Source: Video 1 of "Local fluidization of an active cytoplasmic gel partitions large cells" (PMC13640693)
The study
The authors use cell-free cytoplasm from Xenopus laevis eggs, together with frog and medaka embryos, to study how the contents of very large cells are organised around the time of division, and what the cytoskeleton does in this.

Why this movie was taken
It is part of the basic description of the extract, a cycling egg extract prepared without actin-disrupting drugs. Sperm nuclei with attached centrosomes were added, and a small drop was placed in a PEG-coated glass chamber under mineral oil at 18 °C. There are no cells and no cell cortex. Three panels show the same field: left, Tau-mCherry (magenta, microtubules); middle, GFP-NLS (green, nuclei; a nuclear import marker); right, DIC (transmitted light, texture of the cytoplasm). Maximum projection of 2 z-planes. The printed clock (h:min:s) runs from 0:00:00 to 1:39:51 over 16 frames. Scale bar 200 µm.

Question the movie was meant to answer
How do microtubules, nuclei and the texture of the surrounding cytoplasm change over time in this extract?

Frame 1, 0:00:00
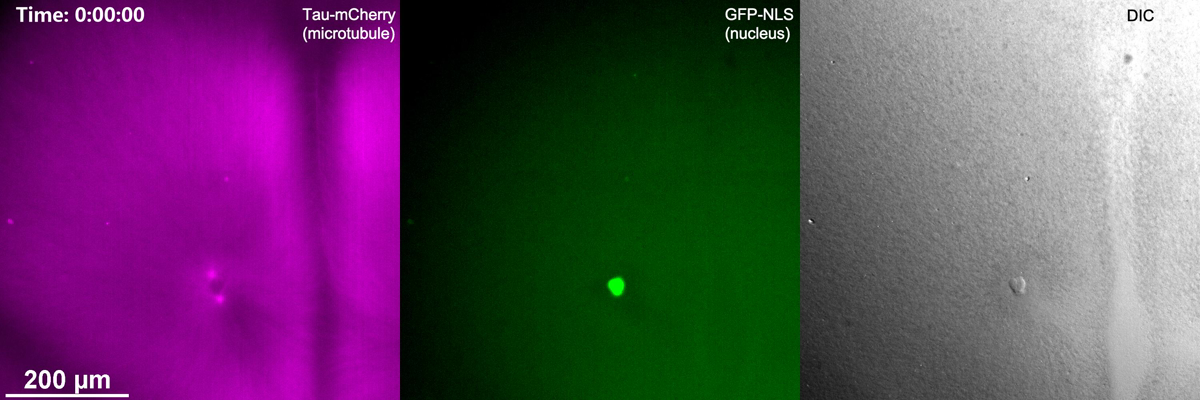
This is egg cytoplasm running its own cell cycle without cells, membrane boundaries or a cortex. Cyclin synthesis and destruction normally drive Cdk1 up and down, switching the extract between interphase and mitosis. In interphase, sperm chromatin builds an import-competent nucleus, while its centrosomes nucleate large microtubule asters along which dynein and kinesins move organelles. Mitosis shortens the microtubules and breaks down the nuclear envelope. Actin is left intact, so an actomyosin network could also pull on the cytoplasm. The experiment asks how nuclei, microtubules and cytoplasmic texture change together through these cycles.

The extract is in interphase now: one nucleus, roughly 25–30 µm across, concentrates GFP-NLS far above its surroundings, so its envelope is sealed and importing. Two Tau-mCherry foci flank it, most likely duplicated, separated centrosomes, and faint radial streaks suggest that their microtubules extend far into the cytoplasm.

The cytoplasm is already partitioned. A band to one side of the nucleus is poor in microtubules and smooth in DIC, so probably poor in organelles, with microtubule-rich cytoplasm on both sides. Soluble GFP-NLS continues across it, arguing against an oil gap. It resembles the borders between neighbouring asters in other interphase extracts, but one frame cannot show how it formed.

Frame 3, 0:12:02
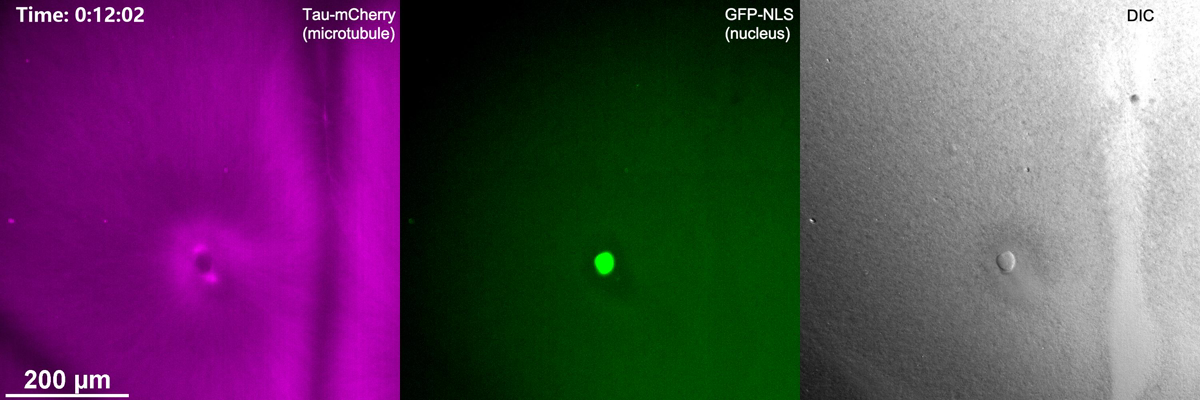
The extract remains in interphase: the nucleus keeps importing GFP-NLS, rounds up and swells by a few micrometres, so its envelope is intact. The two centrosomes still flank it, and a denser halo of microtubules has built up around them, about 100 µm across. This probably reflects more nucleation near the centrosomes. A darker, textured DIC zone in the same place suggests that organelles are gathering there, perhaps carried inward by dynein, although DIC cannot identify them.

The nucleus and its centrosomes travel together, about 40 µm in 12 minutes, while nearby particles move much less. Pulling by motors on the aster is a likely cause, but local cytoplasmic flow could contribute.

The band persists but is not empty. A thin microtubule bundle along it becomes clearer, with a bright spot that drifts in step with a dark particle, opposite to the nucleus's main direction. This suggests that material flows along the band; actomyosin contraction is one possible driver, but actin is unlabelled.

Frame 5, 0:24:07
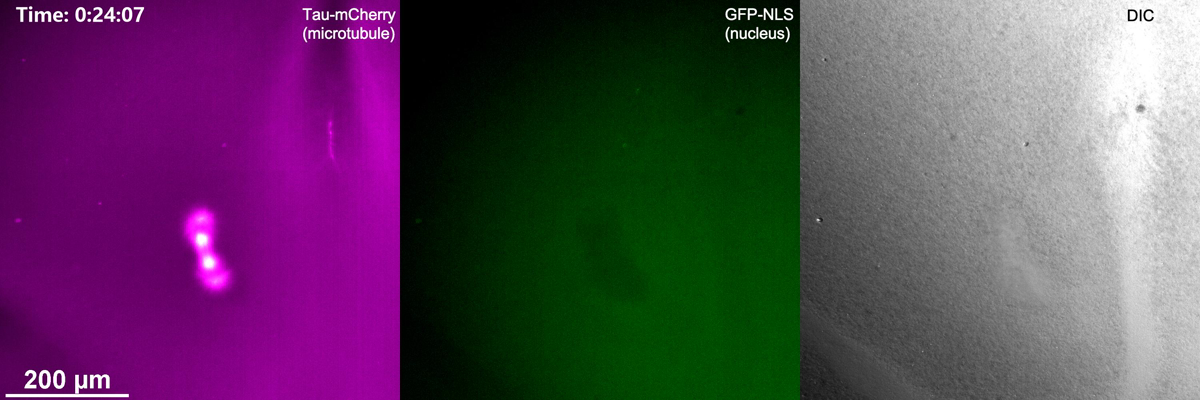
The extract enters mitosis. At 0:18:05 the nucleus is still importing, but the halo has gone. The centrosomes hold more microtubules and lie farther apart, about 75 µm. By 0:24:07 the GFP-NLS focus has vanished, so the envelope has broken down and released its contents, and a compact spindle-like structure stands in its place. Rising Cdk1 activity is the likely trigger: it disassembles pores and lamina and makes microtubules shorter and more dynamic, which fits the loss of long radial streaks. Four foci lie in line. The outer pair, about 105 µm apart, continues the separation of the centrosomes and probably marks their small mitotic asters. The brighter inner pair, about 40 µm apart with a dimmer gap between them, is probably the spindle's two dense halves; without a chromatin label, the exact mitotic stage is uncertain.

GFP-NLS is slightly depleted around the whole spindle, in a patch that is also smooth in DIC. A smaller patch of this kind already lay beside the nucleus, so it is not purely a mitotic structure; packed fine membranes such as ER may exclude both the protein and larger organelles.

Tau-mCherry contrast across the lower band largely disappears, yet the DIC band persists. Microtubule arrays thus reorganise faster than the organelle pattern they probably helped to build. The bundle in the upper band remains, brighter and more compact.

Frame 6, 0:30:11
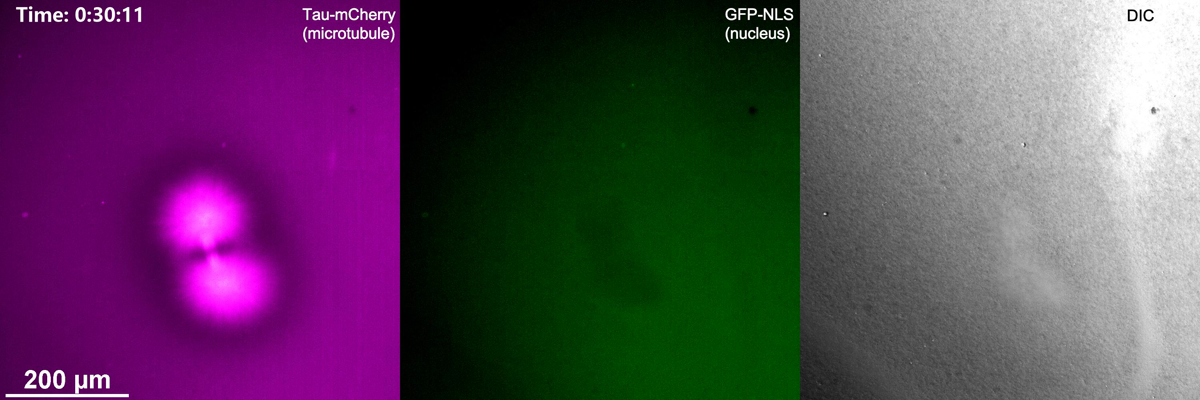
The extract is leaving mitosis: the compact spindle has given way to two large, dense asters, each about 140–150 µm across. Their centres lie about 110 µm apart, where the outer spindle foci lay, which supports those foci as the centrosomes and shows that the centres have barely moved. Falling Cdk1 activity as cyclin B is destroyed probably lets microtubules grow longer and nucleate throughout the asters. Along the division axis their outer edges advance about 48 µm in six minutes, averaging 8 µm/min. The wide dark rim around both suggests that they capture Tau-mCherry faster than diffusion replaces it, though weaker local polymerisation is also possible.

The asters remain separate, with microtubule-poor wedges at their midplane and a narrow bridge between them, perhaps a remnant of the central spindle. In other egg extracts, PRC1, Kif4A and Aurora B keep such boundaries sparse; none is labelled here.

GFP-NLS stays excluded in two lobes, matched by smoother DIC patches, with no importing nucleus yet. The old band's bundle fades, by disassembly or leaving focus, and its dark particle shifts about 20 µm away from the asters. The DIC band survives, so its texture outlasts visible microtubule contrast.

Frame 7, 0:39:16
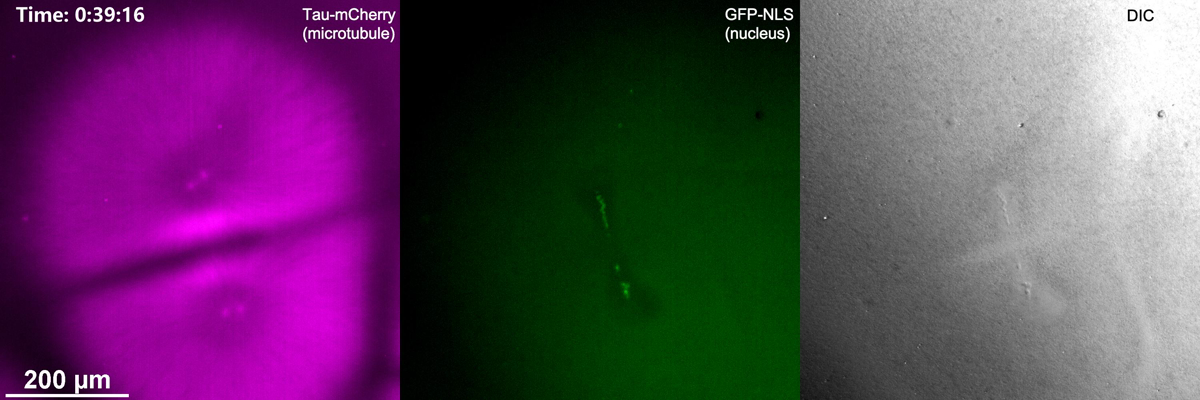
The extract has returned to interphase, and its two asters now fill most of the field. Their free edges advance roughly 160–240 µm in nine minutes, or 18–27 µm/min and faster than before, so low Cdk1 probably favours sustained growth and nucleation away from the centrosomes. Each aster holds a pair of foci about 25 µm apart, probably duplicated centrosomes. The pairs lie about 220 µm apart, twice the earlier distance between aster centres, perhaps drawn outward by dynein pulling against cytoplasmic organelles.

Where the asters meet, they do not merge: a microtubule-poor band replaces the bridge, and a smooth DIC streak appears along part of it. This shows a border forming between asters and strengthens that reading of the older band.

GFP-NLS gathers in chains of small bodies trailing each centrosome pair toward the border. These are probably karyomeres, chromosomes individually enclosed and starting import before fusing into daughter nuclei. Tau-mCherry and GFP-NLS are both reduced around the centrosomes, consistent with packed organelles there.

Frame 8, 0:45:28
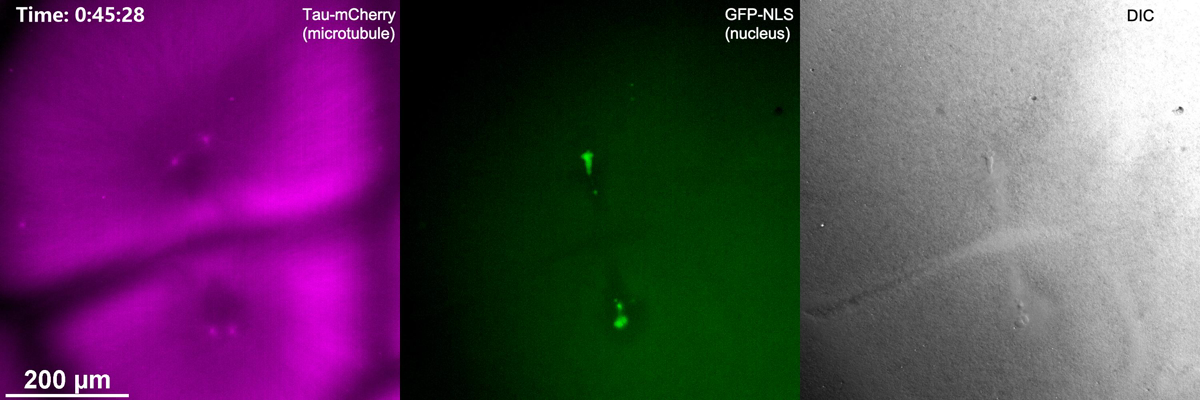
The extract continues through early interphase, and its daughter centrosome–nucleus units move apart. The two centrosome pairs separate from about 220 to 300 µm, roughly 13 µm/min. A particle ahead of the upper pair travels nearly 50 µm the same way, while one far to the side barely moves. Surrounding cytoplasm therefore moves with the aster centre, which favours coupled transport or flow over centrosomes sliding through a stationary gel, as in other frog egg extracts, where organelles and F-actin move outward with the asters (PMC7759381). Dynein and actomyosin are candidate drivers.

Within each pair, sister centrosomes separate, to about 60 µm above the border and 33 µm below. The GFP-NLS chains condense into fewer, brighter bodies, as expected if karyomeres import and fuse. Both masses gain on their centrosomes but still trail them, by about 16 µm above and 21 µm below instead of nearly 40; dynein may carry both inward. A thin wake, smooth in DIC and low in GFP-NLS, runs from each mass back toward the border.

The border persists and bends, and its smooth DIC streak now extends along much of it. Cytoplasmic texture is thus following the microtubule boundary after a delay. Faint GFP-NLS loss there warns that the border may differ in more than organelle content.

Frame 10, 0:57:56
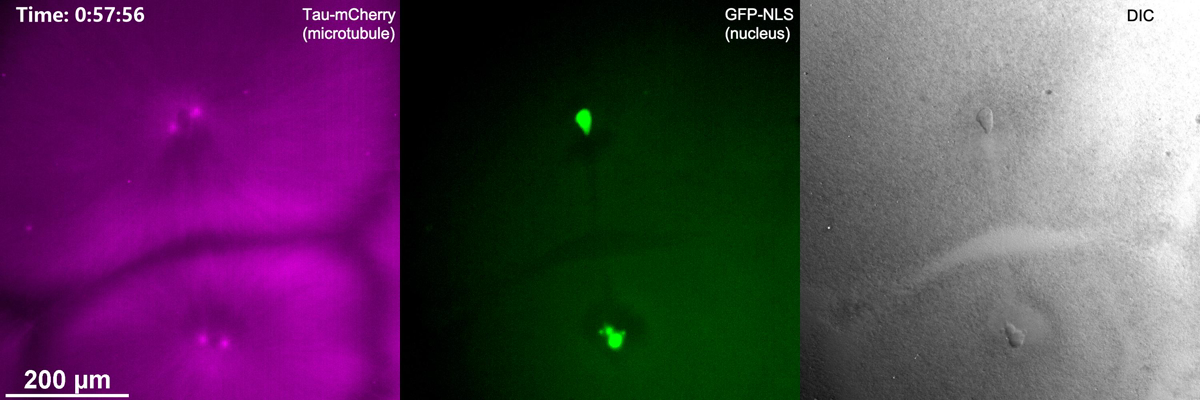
The daughter units are maturing into interphase nuclei and settling into separate territories. The upper GFP-NLS mass becomes one smooth, bright, teardrop-shaped nucleus about 40 µm long, and both masses now sit between their centrosomes. Dynein probably draws them there, while import and membrane fusion complete the envelopes. The lower nucleus remains lobed, so its karyomeres have probably not fully merged.

The units keep separating, from about 300 to 360 µm, but at only about 5 µm/min. The upper centrosomes draw closer to each other, to about 45 µm. The upper unit now gains on the particle ahead, which ends mostly displaced sideways, so cytoplasm and aster centre no longer move closely together.

The bright aster edges fade as Tau-mCherry evens out, by redistribution or partly bleaching. Microtubule-rich cytoplasm beyond the right edge narrows the gap there to a three-way border, as in cell-like compartments. The smooth DIC streak widens while the microtubule-poor band does not, suggesting that organelles continue leaving the border, probably carried inward along both asters.

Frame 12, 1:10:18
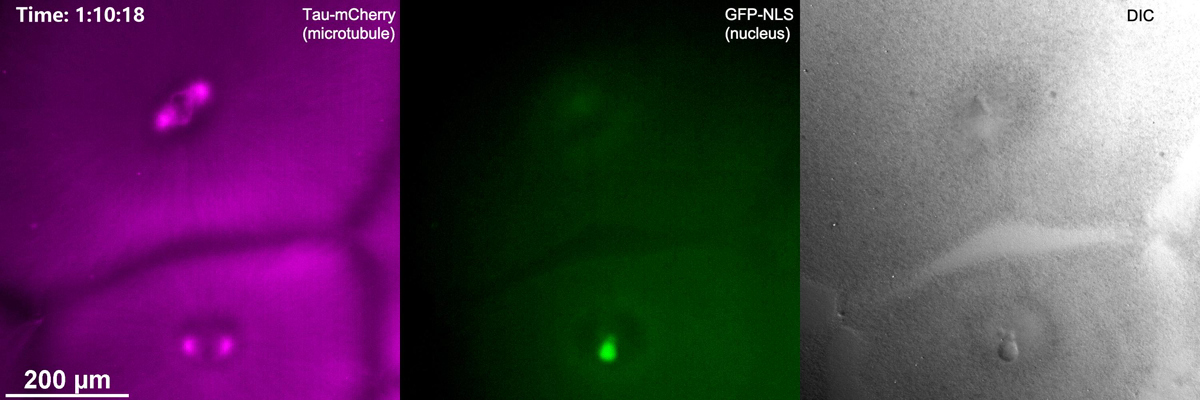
The extract enters its second mitosis, with the two daughter units slightly out of step. At 1:04:13 both nuclei still import; by 1:10:18 the upper nucleus has released its GFP-NLS into a faint cloud, so its envelope has broken down. The lower nucleus dims and blurs at its edge, and its small side lobes lose most of their GFP-NLS although two remain outlined in DIC, probably because its envelopes are beginning to leak, the lobes' first. In other cycling extracts mitosis usually starts at nuclei, which act as pacemakers (PMC7755385), so a difference in nuclear maturity or import could explain the lag; a passing Cdk1 wave is another possibility. This breakdown comes about 46 minutes after that of the parent nucleus, one cycle.

Sister centrosomes separate, from about 46 to 76 µm above and 36 to 61 µm below, mostly in the last six minutes, and nucleate more densely. Fine microtubules now enclose the vacated nuclear space, suggesting early spindle assembly. The new axes lie oblique or nearly parallel to the border, turned from the first division axis.

The border's microtubule gap and widening smooth DIC streak persist, so the partition has so far outlasted mitotic entry. The units' separation slows to about 2–3 µm/min.

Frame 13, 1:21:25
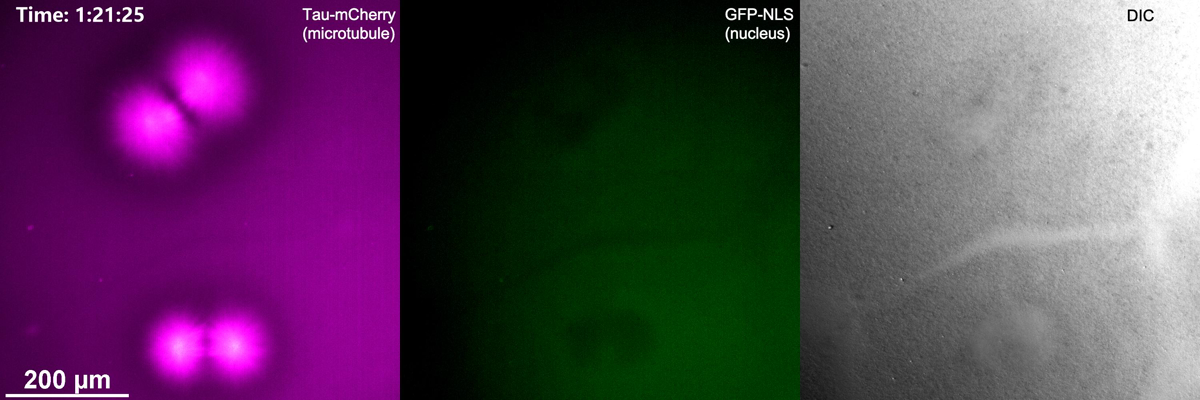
The extract is leaving its second mitosis, and each daughter unit has built two new asters, so the division pattern repeats without a cortex. The lower nucleus has lost its GFP-NLS signal too; the spindles themselves fell in the 11 minutes between frames. Falling Cdk1 probably favours renewed aster growth. The upper asters are about 130 µm across and lie behind a sharp microtubule-poor midplane; the lower ones are about 115 µm and still bridged, so the upper unit remains slightly ahead. Each pair keeps the axis its centrosomes had before, suggesting that this positioning sets the division direction. Neither unit has moved much farther from the other.

The old inter-unit border loses its Tau-mCherry contrast, as the original band did in the first mitosis, presumably as old interphase microtubules disassemble. Its smooth DIC streak and faint GFP-NLS deficit persist, but the streak narrows by about a third, from roughly 48 to 33 µm. Organelles may be spreading back once microtubule transport stops, or flow may be closing the zone. The texture thus preserves the partition, imperfectly, between microtubule generations.

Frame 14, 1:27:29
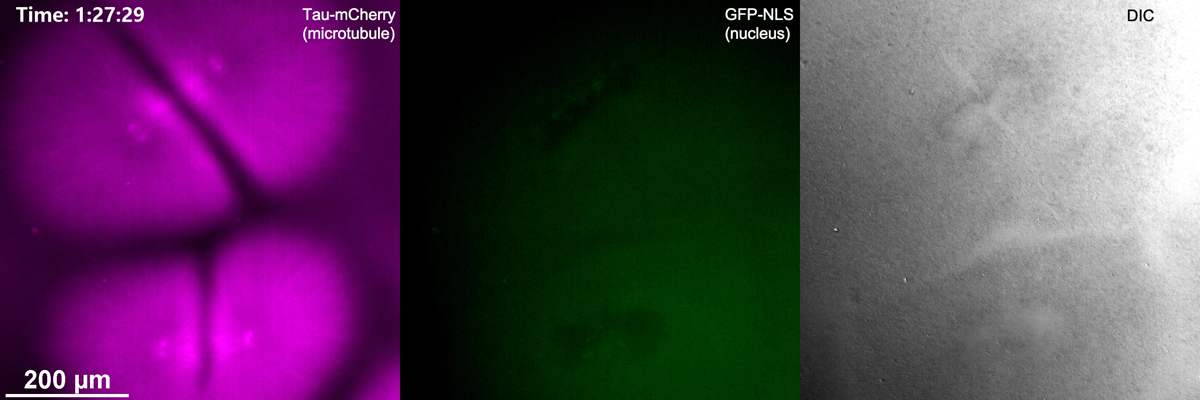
The extract is back in interphase, and its four asters now divide the field into cell-like territories without membranes. Their free edges advance about 135–175 µm in six minutes, or 22–29 µm/min, repeating the fast growth after the first division and fitting low Cdk1. Each sister pair keeps a sharp microtubule-poor midplane; the lower bridge is gone. Paired foci in the asters suggest duplicated centrosomes.

Non-sister asters from the two units also stop short of each other, so a shared spindle is not needed to form a border. This new gap overlaps the old DIC streak centrally, but departs from it at one end, where the lower aster approaches or covers it. The meeting of asters, more than inherited texture, probably sets the border. The old streak blurs and fades, while a short smooth streak appears at the upper midplane, suggesting that organelles are redistributing again. Faint GFP-NLS specks in both units probably mark karyomeres starting import.

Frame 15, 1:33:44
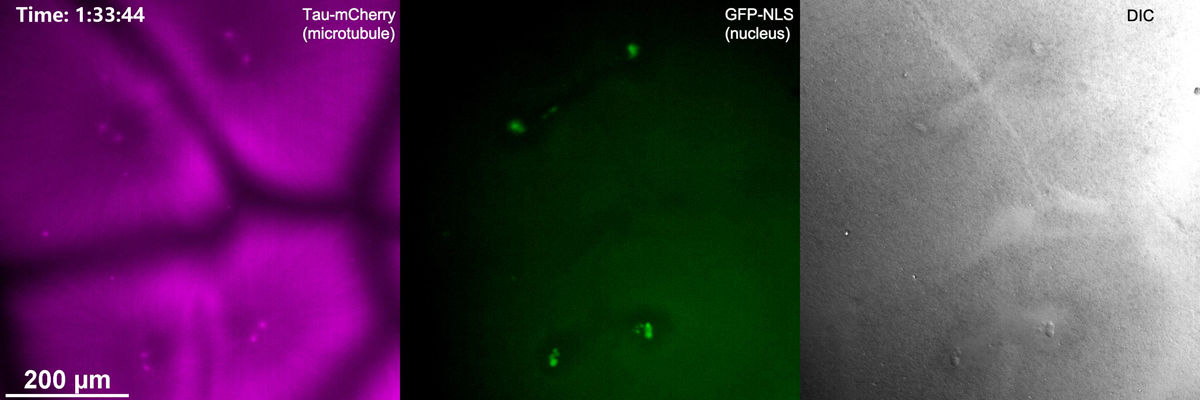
The extract settles into early interphase with four daughter nuclei. Bright GFP-NLS bodies now lie beside each centrosome pair, so envelopes are sealing and importing. The upper masses are more compact while the lower remain clumped, probably as unfused karyomeres; a dim strand between the upper masses may be lagging chromatin.

Centrosome pairs move apart by about 80 µm above and 50 µm below, or 13 and 8 µm/min, repeating the first cycle's early separation. Tau-mCherry thins around them, again fitting organelle packing.

The borders now diverge. The lower sister midplane loses most of its gap, and all of it nearest the inter-unit border, so microtubules probably invade from one or both sides. In other cycling extracts such borders are intrinsically unstable, because autocatalytic nucleation lets one aster grow into its neighbour and the Aurora B complex then leaves the interface (PMC12979205). The same may be starting here, though tilt or focus could contribute. The upper midplane persists and gains a long smooth DIC streak. The inter-unit gap narrows at one end, where neighbouring microtubules close a new three-way junction, and a fresh DIC streak follows it beside the blurred old one. Texture is again being rewritten along the surviving borders.

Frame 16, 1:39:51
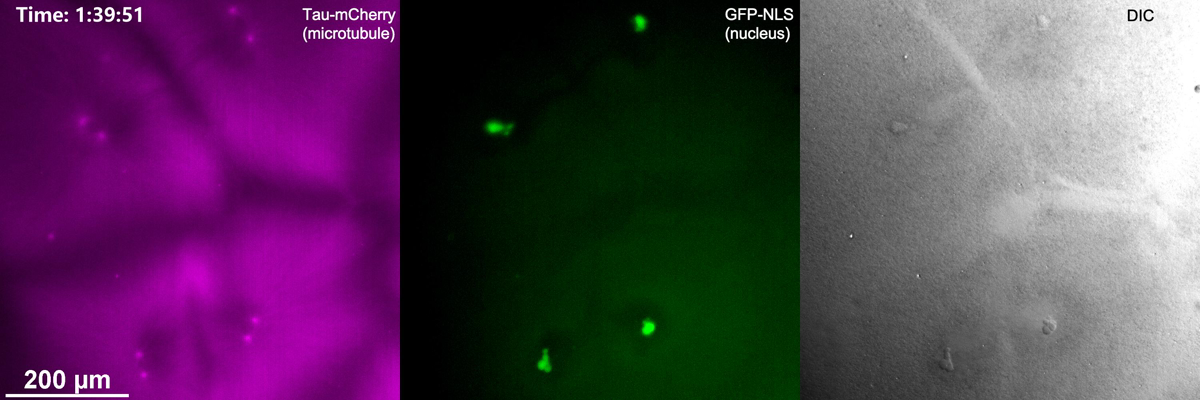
The extract continues through its third visible interphase, with the four nuclei maturing. GFP-NLS gathers into brighter, more compact bodies. One upper nucleus looks nearly round while its sister keeps a lobed tail. Of the lower two, one stays elongated and the other, compact in GFP-NLS, is still a cluster of several vesicles in DIC, so karyomere fusion is uneven and incomplete. The strand between the upper masses disappears. Sister centrosomes move 5–13 µm farther apart, and the lower nuclei now lie between theirs.

Separation differs between units: the upper centrosome pairs move apart by about 47 µm, or 8 µm/min, while the lower pairs stall although their nuclei still shift. The stalled unit has the weaker midplane, so microtubule invasion may weaken outward pulling, though one case cannot prove this. A narrow gap remains there beside a dense microtubule patch, so invasion is incomplete.

Elsewhere, Tau-mCherry gaps shallow, especially near the central junction, by microtubule entry or Tau redistribution. Yet smooth DIC streaks widen along the upper midplane and the inter-unit border, repeating the first cycle's delayed clearing, probably by inward organelle transport. Division has thus renewed the partition without a cortex, but not equally everywhere.

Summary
This cell-free egg cytoplasm runs its own cell cycle, and its microtubule asters repeatedly divide it into cell-like territories without a cortex. Cdk1 oscillations, not measured here, probably set the timing; nuclear envelopes break down about 46 minutes apart. The movie starts in interphase (0:00:00), with an importing nucleus between two centrosomes and a band already partitioning the cytoplasm. The envelope breaks down by 0:24:07 and a compact spindle-like structure forms. Two dense asters appear by 0:30:11, and by 0:39:16 they fill most of the field, meeting at a microtubule-poor border instead of merging. Probable karyomeres mature into two nuclei as the units separate, while a smooth DIC streak widens along the border (0:57:56). A second mitosis begins by 1:10:18, slightly earlier in the upper unit. Four asters stand by 1:21:25, spread by 1:27:29 and organise four nuclei by 1:39:51, not all fully fused. Microtubules probably position nuclei and clear organelles from borders through dynein, but neither dynein, organelles nor actin is labelled.

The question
The movie answers clearly what changes and in what order, but only partly why. Microtubules alternate between field-wide interphase arrays (0:00:00, 0:57:56, 1:39:51) and compact mitotic or early post-mitotic structures (0:24:07, 0:30:11, 1:21:25). Nuclei import GFP-NLS, lose it at mitosis and reform, giving one, two, then four. The cytoplasm follows the microtubules with a delay: a border appears with only a partial DIC streak (0:39:16), the streak extends and widens later (0:45:28–0:57:56), and the texture survives when microtubule contrast fades (1:21:25) before new borders rewrite it (1:27:29–1:39:51). This order supports microtubule-based partitioning, but one unperturbed field cannot separate motor transport, flow and actomyosin.

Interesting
First, cytoplasmic texture outlasts the microtubule border through mitosis (0:24:07, 1:21:25), although the streak narrows by about a third. Slow organelle remixing could preserve a partition between microtubule generations. A companion recording from the study supports this: acidic vesicles stay at about half or less of the neighbouring level along the old border during the next mitosis, while that gap also narrows. I am confident of the persistence, not of a function. Depolymerising microtubules or inhibiting dynein at chosen phases, with organelles labelled, would test it.

Second, the lower sister midplane loses much of its gap after 1:27:29 while the upper one persists, and the lower centrosome pairs then stall. Aster borders are known to be unstable to invasion driven by autocatalytic nucleation, faster when the asters differ more in mass, and normally mitosis resets them in time (PMC12979205). Invasion could weaken outward pulling. Confidence is low to moderate: this is one case, and tilt is possible. Tracking EB1 and Aurora B across many borders, with matched and unmatched aster sizes, would test it.

Third, soluble GFP-NLS is faintly depleted along the later smooth border (0:57:56, 1:21:25), although an organelle-poor zone should have more room for it. A dense interphase actin gel is an unlikely reason: other extracts lose F-actin along such zones (PMC7759381), and in the companion recording Lifeact also dips there. EB1 does not dip there once that border has widened, which argues against thinner extract, although EB1 also binds microtubules. Perhaps some GFP-NLS is held on membranes or importins outside the zone; I am unsure. Inert dextran, GFP without an NLS and z-stacks would distinguish these.

